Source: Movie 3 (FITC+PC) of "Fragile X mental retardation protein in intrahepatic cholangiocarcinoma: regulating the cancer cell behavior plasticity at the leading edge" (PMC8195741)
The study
The authors examine FMRP in human tumour tissue and in metastatic cholangiocarcinoma cell lines. They ask where the protein sits in the cells and whether it has a part in migration and invasion.

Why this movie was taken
It is the control for movies of cells expressing FMRP fused to GFP. HuCCT cells, a human intrahepatic cholangiocarcinoma line, were transiently transfected with the empty vector expressing eGFP alone, seeded in fibronectin-coated chambers, and imaged from 24 h after transfection. Green (FITC channel) is eGFP not fused to FMRP, seen only in cells that took up the vector; grey is phase contrast, which shows all cells. The two channels are overlaid in a single panel. Epifluorescence microscope, original magnification 20×, one acquisition every 10 min for 12 h, played at 4 frames per second. No clock or scale bar is visible in the frames supplied.

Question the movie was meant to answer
How is eGFP alone distributed within HuCCT cells over time, including in any cell protrusions, and how do the cells behave?

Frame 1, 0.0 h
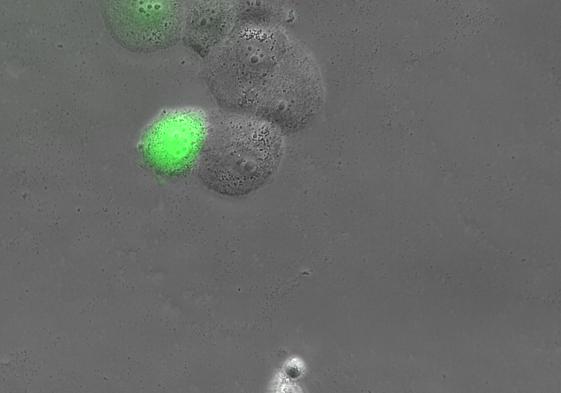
HuCCT cells are bile duct carcinoma cells that keep some epithelial habits: they hold on to one another in islands, while integrins gripping fibronectin let actin push the free edges outward. The experiment asks where eGFP goes when it carries no FMRP. At about 27 kDa and with no RNA-binding or targeting domain, it should diffuse through both cytoplasm and nucleus, so its signal mostly follows cell thickness. Any enrichment of FMRP-GFP in protrusions or granules has to be judged against that baseline.

At the start, a small island is attached and spread beside open substrate. Most of its cells are broad and flat, with granules around nuclei that show nucleoli, and they have smooth, rounded margins with no obvious leading edge. Expression is uneven, as expected from transient transfection: one cell at the island's border is filled with eGFP, another is dim, and their neighbours show little or none. The bright cell is more compact and has a phase halo, so it is probably thicker, which adds to its brightness. Its free margin is ragged with short projections, and faint eGFP reaches at least one of them. The refractile, rounded material apart from the island may be a poorly attached, dividing or dying cell; one frame cannot tell.

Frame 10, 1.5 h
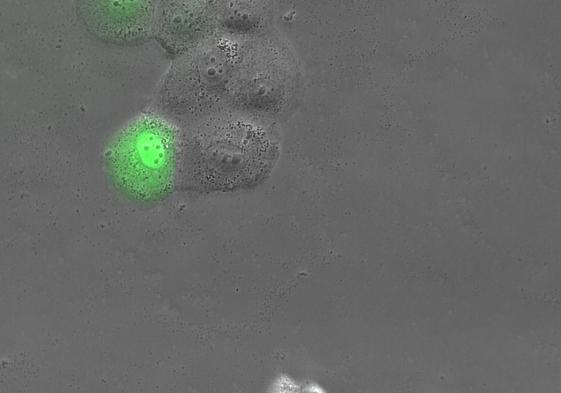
The bright eGFP cell is flattening onto the fibronectin, probably as new integrin contacts let actin push its edge outward. Most of this happens in the first 40 minutes or so: the phase halo weakens, the ragged margin gives way to a broad, smoother front facing open substrate, and the cytoplasmic signal dims. This supports the earlier guess that the cell's thickness added to its brightness. The nucleus now stands out with dark nucleoli. It probably remains the thickest part, and free eGFP often concentrates modestly there, while dense nucleoli largely exclude it. Toward the spreading edge eGFP fades, with no granules or enrichment, as expected for a passive filler.

The island also shifts toward the bright cell's free side while debris on the substrate stays put, so the cells are really moving. Unlabelled neighbours travel too, nuclei included, and one spreads into the notch until it meets the bright cell. Staying in contact suggests collective movement, though the cause of its direction is unclear.

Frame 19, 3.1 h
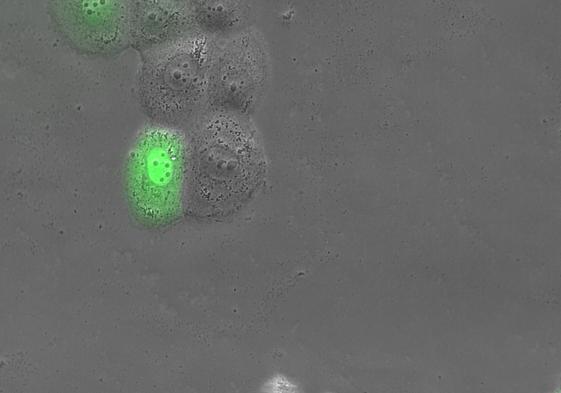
The bright eGFP cell gives up the front it had just spread and slides along its unlabelled neighbour. Its free margin gradually withdraws while its far end advances along the shared border; the nucleus moves mainly along that border and only a little back from the free side. The cell keeps nearly the same spread area, so it changes shape more than it shrinks, becoming narrower and elongated while still attached. Retraction probably combines loss of substrate contacts with actomyosin contraction, while junctions keep the two cells together. The earlier front was therefore only a transient spread.

The neighbour likewise pulls in its outer side and extends alongside the bright cell, its granules spreading from a one-sided crescent to a ring around the nucleus. The cells on the other side of the pair, including the dim eGFP cell, keep moving toward the pair's free side, so the island is shearing and rearranging rather than migrating as one unit.

Free eGFP still fills cytoplasm and nucleus around dark nucleoli, with no granules or enrichment at either the retreating or the advancing edge. The dim cell's nucleus shows similar dark nucleoli, so that pattern is not peculiar to high expression.

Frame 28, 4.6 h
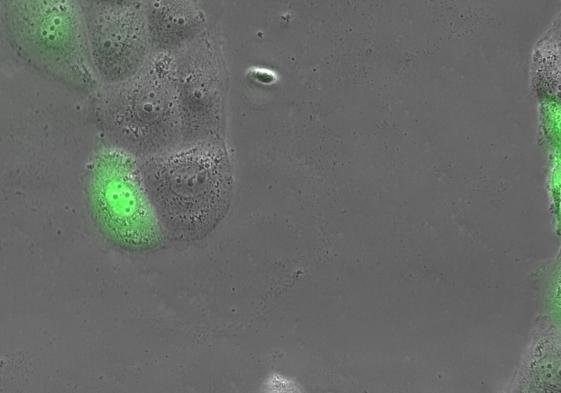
The island now travels largely as one unit, so the shearing seen earlier was temporary. The bright cell, its neighbour, the two unlabelled cells behind them and the dim cell all move toward the bright cell's free side while substrate debris stays put. The sideways movement starts slowly and becomes clear from about 3.6 h. Junctions probably transmit pulling force between the cells, although each could also be crawling on its own fibronectin contacts.

Rearrangement continues within the group: the bright cell tapers and its border with the neighbour swings oblique, while the dim cell extends a pointed end along an unlabelled cell, closing the notch between them. On the trailing side, two unlabelled cells smooth their margins into a nearly continuous edge, perhaps under shared actomyosin tension.

A second group with uneven eGFP moves in from across the open substrate toward the island, with its first margins visible by about 3.9 h. A small refractile body with faint signal, perhaps a shed cell or fragment, settles beside the island at 3.4 h and shifts between frames for the next half hour, so it is only loosely attached. Free eGFP remains diffuse, with dark nucleoli, and only faintly fills the dim cell's pointed extension.

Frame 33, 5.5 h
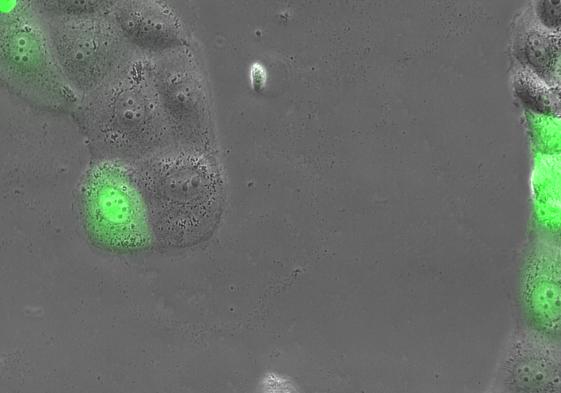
The island keeps moving toward the bright cell's free side, but unevenly: the dim cell and the unlabelled cells behind it travel several times farther sideways than the bright cell and its neighbour, so the whole-unit movement has partly given way to shear. The lagging bright cell draws in its tapered end and becomes shorter and rounder. Its contractility or firmer adhesion may slow it, but it stays attached to its neighbour.

The second group advances in the same direction, so it follows the island rather than meeting it, and the gap hardly closes. One moderately labelled cell at its front pushes out small, ragged flaps from about 4.8 to 5.1 h, then smooths over as its edge moves forward, probably actin-driven lamellipodia testing the fibronectin. eGFP is faint there and stronger around its nucleus, as expected for a filler in thin cytoplasm. Its brightest neighbour is different inside: in the eGFP channel alone it holds several rounded compartments that are darker than the surrounding cytoplasm by 5.5 h. They are probably vacuoles, whose contents free eGFP cannot enter.

An intensely labelled rounded body also appears beside the dim cell from 5.1 h; whether it is a bright cell or debris is unclear. The refractile body near the island turns in place, fitting its loose attachment.

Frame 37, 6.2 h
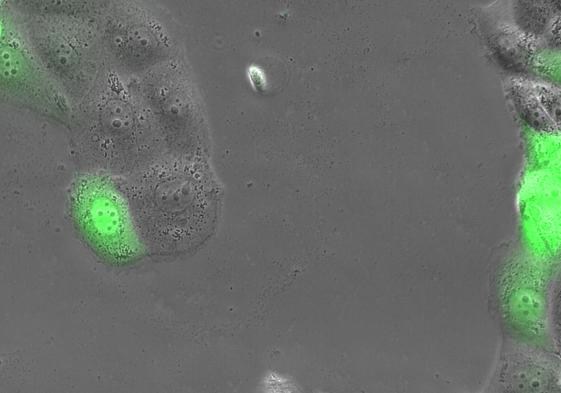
The second group now advances faster than the island's rear edge, so the open gap finally begins to narrow. Its moderately labelled front cell pushes a broad, thin sheet onto the fibronectin, first visible around 5.7 h and wider by 6.2 h. The cell edge moves ahead while the nucleus follows more slowly, which fits Arp2/3-driven lamellipodial growth, though actin is not labelled here. Phase contrast outlines this sheet, but eGFP nearly vanishes within it: a passive filler in very thin cytoplasm gives little signal, a useful baseline for judging FMRP-GFP there. Unlabelled cells farther along the front also extend toward the gap, so this does not require eGFP.

The island moves more uniformly again. The bright cell and its neighbour travel almost as far as the dim cell, so the lag was temporary. The bright cell stretches obliquely along its neighbour, whose nucleus shifts forward while its outer edge barely moves and forms a small corner, perhaps because adhesions hold its rear.

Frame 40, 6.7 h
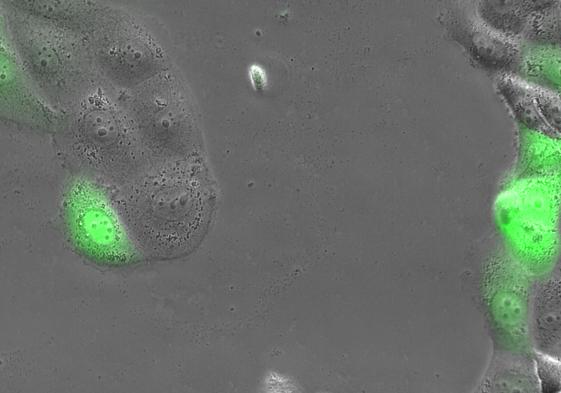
The second group is closing the gap because its cells advance by different means, while the island retreats more slowly. In the moderately labelled cell, the nucleus and granular cytoplasm move into the sheet laid down earlier, the nucleus gaining on the edge. This looks like the follow-through after protrusion, probably pulled by actomyosin. eGFP moves with the thicker cell body and stays faint at the rim.

The very bright cell next to it instead bulges forward as a rounded, halo-edged front with no obvious thin sheet, so it is probably thick there. The eGFP channel alone shows why: broad, smooth-edged compartments poor in eGFP lie just behind that front, with smaller ones around the nucleus, and the dark patch in the overlay is part of this system. These are most likely vacuoles, and they probably inflate the bulge; whether they began as macropinosomes, degradative vacuoles or a response to transfection cannot be told. Farther along, an unlabelled cell extends a broad, uneven front.

In the island, the unlabelled cells again outpace the bright pair. The neighbour's rear corner first persists, then smooths away, supporting the idea of an adhesion holding it and letting go.

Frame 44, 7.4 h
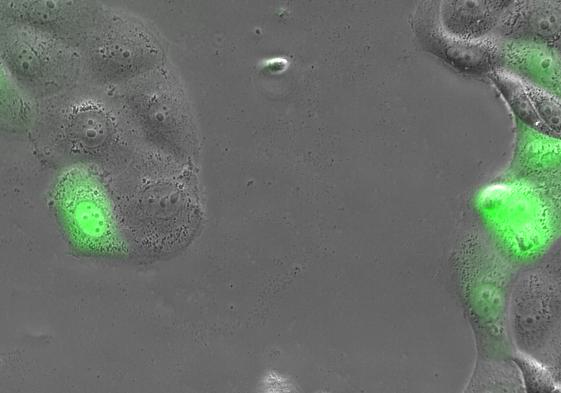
The second group keeps gaining on the island, but its front advances as separate bulges. In the moderately labelled cell, granular cytoplasm fills the sheet laid down earlier and the nucleus follows, slightly outpacing the rim, so the follow-through continues. eGFP stays faint there and brighter over the nucleus. The unlabelled cell behind moves up in contact with it. The unlabelled front farther along also extends, while the edge between hardly moves and curves inward, perhaps held by adhesions or a taut actin cable.

The very bright cell still pushes a thick, halo-edged cap forward while its far end draws in. In the eGFP channel the compartments behind the cap come together by 7.0 h into one large eGFP-poor space almost as wide as the nucleus, which the cap covers. Merging and a smooth outline fit fusing vacuoles; in other cells early macropinosomes fuse with one another in this way (PMC4179697), though nothing here identifies the type. A rounded lobe appears at the far end at 7.2 h and is gone by 7.4 h. Its centre is also poorer in eGFP than its rim, so a vacuole pressing on the surface is likelier than a simple bleb, which would fill with cytosolic eGFP.

The island retreats more slowly, its dim cell fastest.

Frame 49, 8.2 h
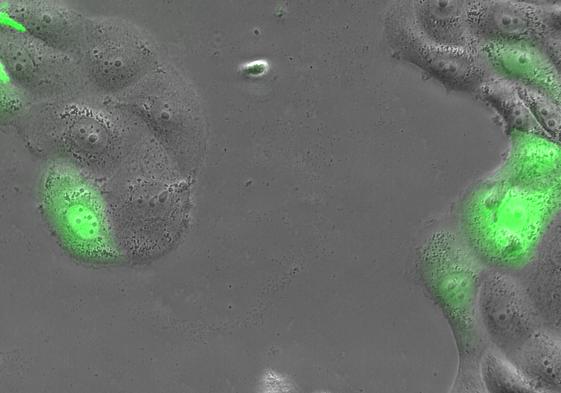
The second group keeps gaining as its very bright cell changes from a thick bulge into a spread front. The cap's halo weakens after 7.9 h and is nearly gone by 8.2 h, the margin widens with granules showing in its thinner rim, and a thin sheet fills the notch beside its labelled neighbour. The large eGFP-poor space under the cap shrinks from a rounded to an irregular outline between 8.1 and 8.2 h, while two smaller ones at the far end become one by 8.1 h. Loss of vacuole volume probably lets the bulge flatten, alongside new integrin contacts that let actin spread the edge, as in the island's bright cell earlier.

The moderately labelled cell advances steadily, its nucleus keeping pace with a thin, nearly eGFP-free rim while its rear draws into a narrow neck. The lagging edge farther along finally moves and roughens with small projections.

The island almost stalls, and one trailing cell spreads slightly back into the gap. At its far side, an intensely labelled body reappears at 7.5 h and by 7.9 h lies as a narrow strip between dim cells; a second strip appears at the pointed dim cell by 8.2 h. If these are processes from cells out of view, free eGFP can brightly fill a slender protrusion without FMRP, but labelled debris is also possible.

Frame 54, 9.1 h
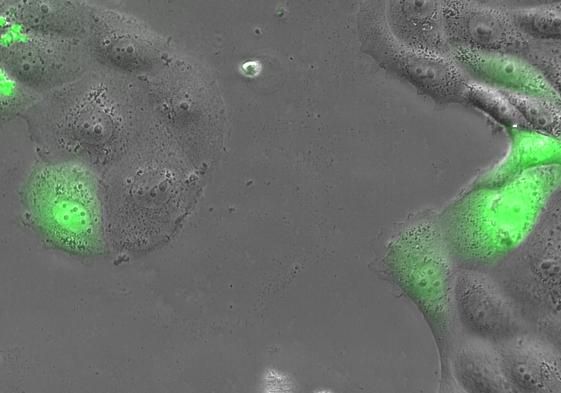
The gap now closes from both sides because the island is spreading apart. Its unlabelled trailing cells push a flat margin back toward the second group and their nuclei follow, while the bright cell widens toward its free side, fastest after 8.7 h, and draws in its pointed end. Junctions still hold them together, so opposed traction probably stretches the island. Dark, irregular tufts on the unlabelled margins may be ruffles.

In the second group, the moderately labelled cell keeps crawling forward, nucleus and edge together. The very bright cell extends granular cytoplasm while its nucleus barely moves, and eGFP fades smoothly toward that front. The bright cell beside it narrows into a stretched arm with a smooth, phase-bright concave edge, probably under actomyosin tension between advancing neighbours. The very bright cell's eGFP-poor compartments narrow to slits against the nucleus, as would shrinking vacuoles in a flattening cell.

The two intense structures at the island's far side break into clumps, so my reading as healthy eGFP-filled processes is weaker; blebbing or dying cells are plausible.

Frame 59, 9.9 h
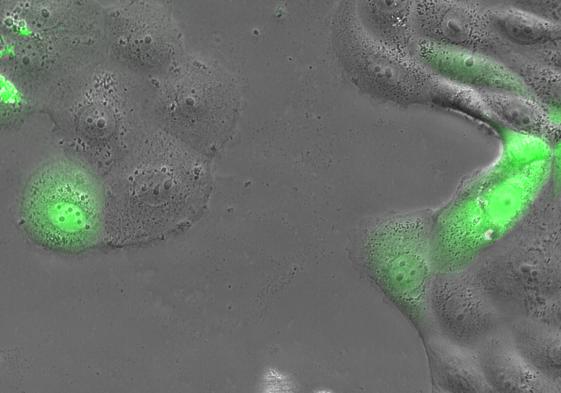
The gap keeps narrowing from both sides, now mainly because the second group moves cell bodies as well as edges. In its unlabelled front cells and the dim labelled cell behind them, nuclei travel farther than the outer margin, and the ragged projections smooth away, which fits cell bodies catching up after protrusion. The moderately labelled cell advances steadily behind a thin, nearly eGFP-free rim.

Between these advancing flanks, the smooth concave edge moves less and so deepens, supporting the idea of a contractile edge under tension. The very bright cell narrows and elongates, probably pulled along by its neighbours. Phase-bright patches now mark the places beside its nucleus where eGFP is low, and change shape within 10 minutes; they are probably the remnants of its vacuoles, whose condensed contents would refract more.

In the island, trailing cells continue into the gap. The notch beside the bright cell widens as its unlabelled neighbour withdraws there, while the bright cell stays nearly in place. At its far side, small phase-bright-rimmed vesicles lie beside an intensely labelled spot by 9.9 h, so a cell there may have taken up labelled debris.

The loosely attached refractile body shifts, then is gone by 9.6 h.

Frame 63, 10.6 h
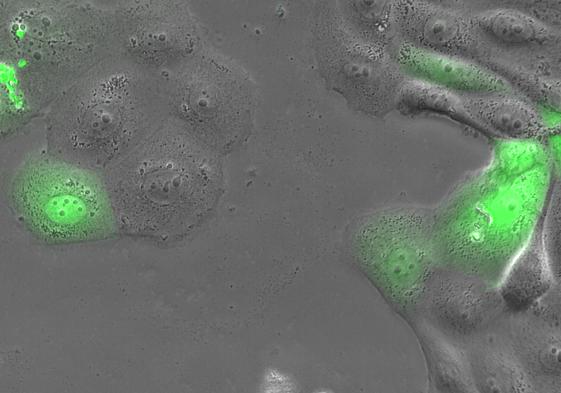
An unlabelled cell behind the second group's very bright cell abruptly contracts. It is still flat at 10.3 h, but by 10.6 h it is a compact, phase-dark body with haloed edges and a thin arm reaching back along its neighbours. Actomyosin contraction with loss of substrate contacts is likely, and the arm probably marks contacts that still hold. Early mitotic rounding or injury is also possible, as its nucleus is no longer clear.

The very bright cell was already widening before this, then spreads further into the vacated space, reversing its earlier narrowing. eGFP fades smoothly toward its thinning margin. A winding phase-bright line beside its nucleus persists and lengthens, and eGFP is low along it, so it is probably a collapsed vacuole rather than a surface fold. The round refractile body nearby does not exclude eGFP and may be attached debris or dense cytoplasm.

The gap narrows further as unlabelled cells on both sides advance with their nuclei; the moderately labelled cell slows. The island's bright cell widens both ways around a nearly stationary nucleus, so edge spreading does not always bring the cell body along.

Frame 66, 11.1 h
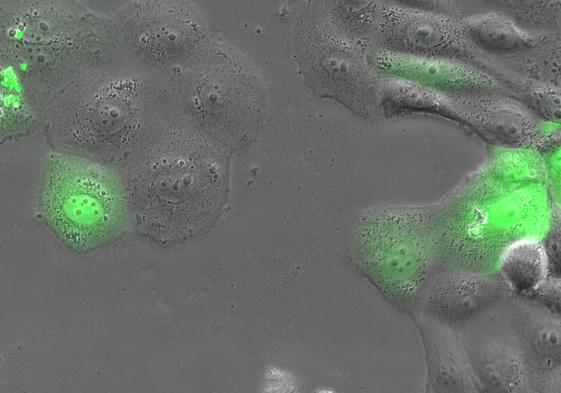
The contracting cell behind the second group's very bright cell rounds up completely. Its thin arm thins by 10.8 h and is no longer visible by 11.0 h, and by 11.1 h the cell is a smooth, strongly haloed ball. That favours mitotic rounding, where cortical tension and adhesion loss make the cell spherical, over the simple retraction I preferred. No condensed chromosomes or cleavage are visible, and cells losing substrate contact can round in much the same way (PMC10165398), so detachment or early death remains possible.

The very bright cell fills the vacated space with a convex margin. Where this presses against the ball, eGFP forms a local patch from 11.0 h that matches the nucleus in brightness by 11.1 h. The margin is probably piled up thickly there, so a free filler can look enriched at an edge. The winding line beside its nucleus collapses into a compact cluster that still excludes eGFP, as shrinking vacuoles might.

The gap narrows sharply where unlabelled cells from both groups face each other, with nuclei and edges advancing, while the moderately labelled cell's rim stalls. The island's bright cell withdraws the free margin it had just spread, and its nucleus follows its neighbours toward the gap, probably through junctional pull. Its free eGFP stays diffuse, without enrichment at the retracting edge.

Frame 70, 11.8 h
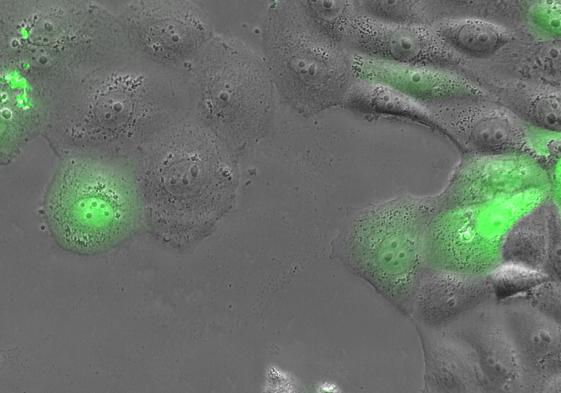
The ball-shaped cell behind the second group's very bright cell has probably divided. It is still round at 11.3 h, two separate bodies occupy its place at 11.5 h, and by 11.8 h one is flat while the other is a haloed spindle. Quick respreading of both fits daughters regaining integrin contacts and supports mitotic rounding over death. The furrow and chromosomes were not seen, so a neighbour emerging from beneath remains possible.

The very bright cell's eGFP patch against the ball becomes brighter than its nucleus and saturates at 11.3 to 11.5 h, then fades by 11.7 h as the flatter body spreads and the cell gives back the space it had filled. Its convex margin becomes concave. Such quick loss fits cytoplasm heaped against a round neighbour and then redistributed, not lasting recruitment of eGFP to the edge.

The two groups now appear to touch where their unlabelled front cells face each other, closing the gap there from about 11.7 h; whether junctions form cannot be seen. The labelled cell at the concave edge ruffles and advances, so that edge no longer lags. The island's bright cell follows its neighbours with a smoother, rounder margin. Its eGFP remains diffuse and brightest over the nucleus, without enrichment at its edges.

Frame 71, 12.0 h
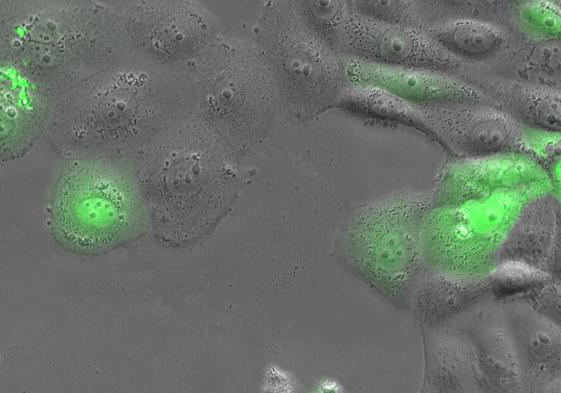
The labelled cell lining the concave edge pulls the second group's lagging margin forward in the last 10 minutes, its fastest step yet. Its smooth, phase-bright border becomes rough and granular as it moves into the bay, so cytoplasm is probably flowing in behind actin-driven protrusion and overcoming the tension suggested earlier. Its eGFP weakens toward that edge without accumulating.

The very bright cell's thick body becomes shorter and lobed. Its eGFP-rich rear arm dims while the body bulges forward and a nucleolus becomes clearer, which fits cytoplasm shifting as thickness changes. The presumed flat daughter advances against its rear. The haloed spindle becomes blunter and less sharply haloed, consistent with respreading, though division remains inferred.

Where the groups touch, nuclei still converge slightly, while the gap stays open beside the moderately labelled cell, whose rim is nearly still. The island's bright cell has almost stopped. Apart from the bright clumps at the island's far side, free eGFP ends as it began, diffuse, strongest where cells are thick or over nuclei, and faint in thin edges.

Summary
HuCCT cells behave as loosely cooperating epithelial groups: edges spread on fibronectin while cell contacts hold neighbours together, probably through actin protrusion, integrin adhesion and junctions. The island's bright eGFP cell first flattens (by 1.5 h), then withdraws that front and slides along its neighbour (3.1 h). The island rearranges and travels away from the space that a second group enters from about 3.9 h. That group pursues it, with thin sheets spreading first and nuclei following (6.2–7.4 h), while a very bright cell advances as a thick bulge over large eGFP-poor compartments, probably vacuoles, before flattening as they shrink (8.2 h). The island nearly stalls at 8.2 h, then its trailing cells reverse into the gap, which closes from both sides by 9.1 h. Unlabelled front cells appear to touch from about 11.7 h, leaving an open bay between the groups at 12.0 h. Meanwhile one cell rounds up (10.6–11.1 h) and probably divides by 11.8 h, as its bright neighbour fills and then gives back space.

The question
Partly, and clearly for the cell body. Free eGFP stays diffuse through cytoplasm and nucleus, is reduced over nucleoli and is stronger where cells are thick. As the island's bright cell nearly doubles its spread area over 12 h, its total signal falls only about 14%, so most of its dimming is thinning rather than loss. Broad protrusions hold little signal, and the moderately labelled cell's rim shows a smooth fall without enrichment. A tapering tail on a labelled spindle-shaped cell (10.3–10.6 h) is faintly filled and fades along its length. The cells spread, retract, shear and migrate together, unlabelled ones included. Two exceptions limit a simple reading: eGFP briefly outshines the nucleus where the very bright cell's margin presses on the rounded cell (11.3–11.5 h), probably from thickness, and bright clumps of unclear origin lie at the island's far side (8.2–12.0 h). Thin rims may fall below detection and slender protrusions are few. In the companion FMRP-GFP movie, labelled cells instead show a nucleus darker than the cytoplasm, with granular signal reaching into a slender process, so neither pattern is explained by eGFP alone; expression and shape differ, so this is a comparison of a few cells.

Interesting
First, the island reverses its trailing edge before contact, between 8.2 and 9.1 h. The approaching group might attract it through secreted factors or substrate strain, or the timing may be chance. The reversal is clear; the cause is not. Compare isolated and facing islands, with receptor inhibitors and traction microscopy.

Second, a neighbour occupies the space of a rounding cell (10.6–11.1 h) and yields it as presumed daughters respread (11.8 h). Groups may accommodate division by passing space between cells. The shape changes are clear, division is probable, and coordination is a guess. Label histone H2B and E-cadherin, and block mitotic entry.

Third, the intense structures break into clumps that, by 12.0 h, overlie a cell with weak diffuse eGFP, and rimmed vesicles lie near one of them from 9.9 h. Cells may engulf eGFP-rich debris, but surface debris, aggregates or autofluorescence are equally possible. Confidence is low. Use confocal stacks, lysosome and membrane dyes, and untransfected cells given labelled debris.

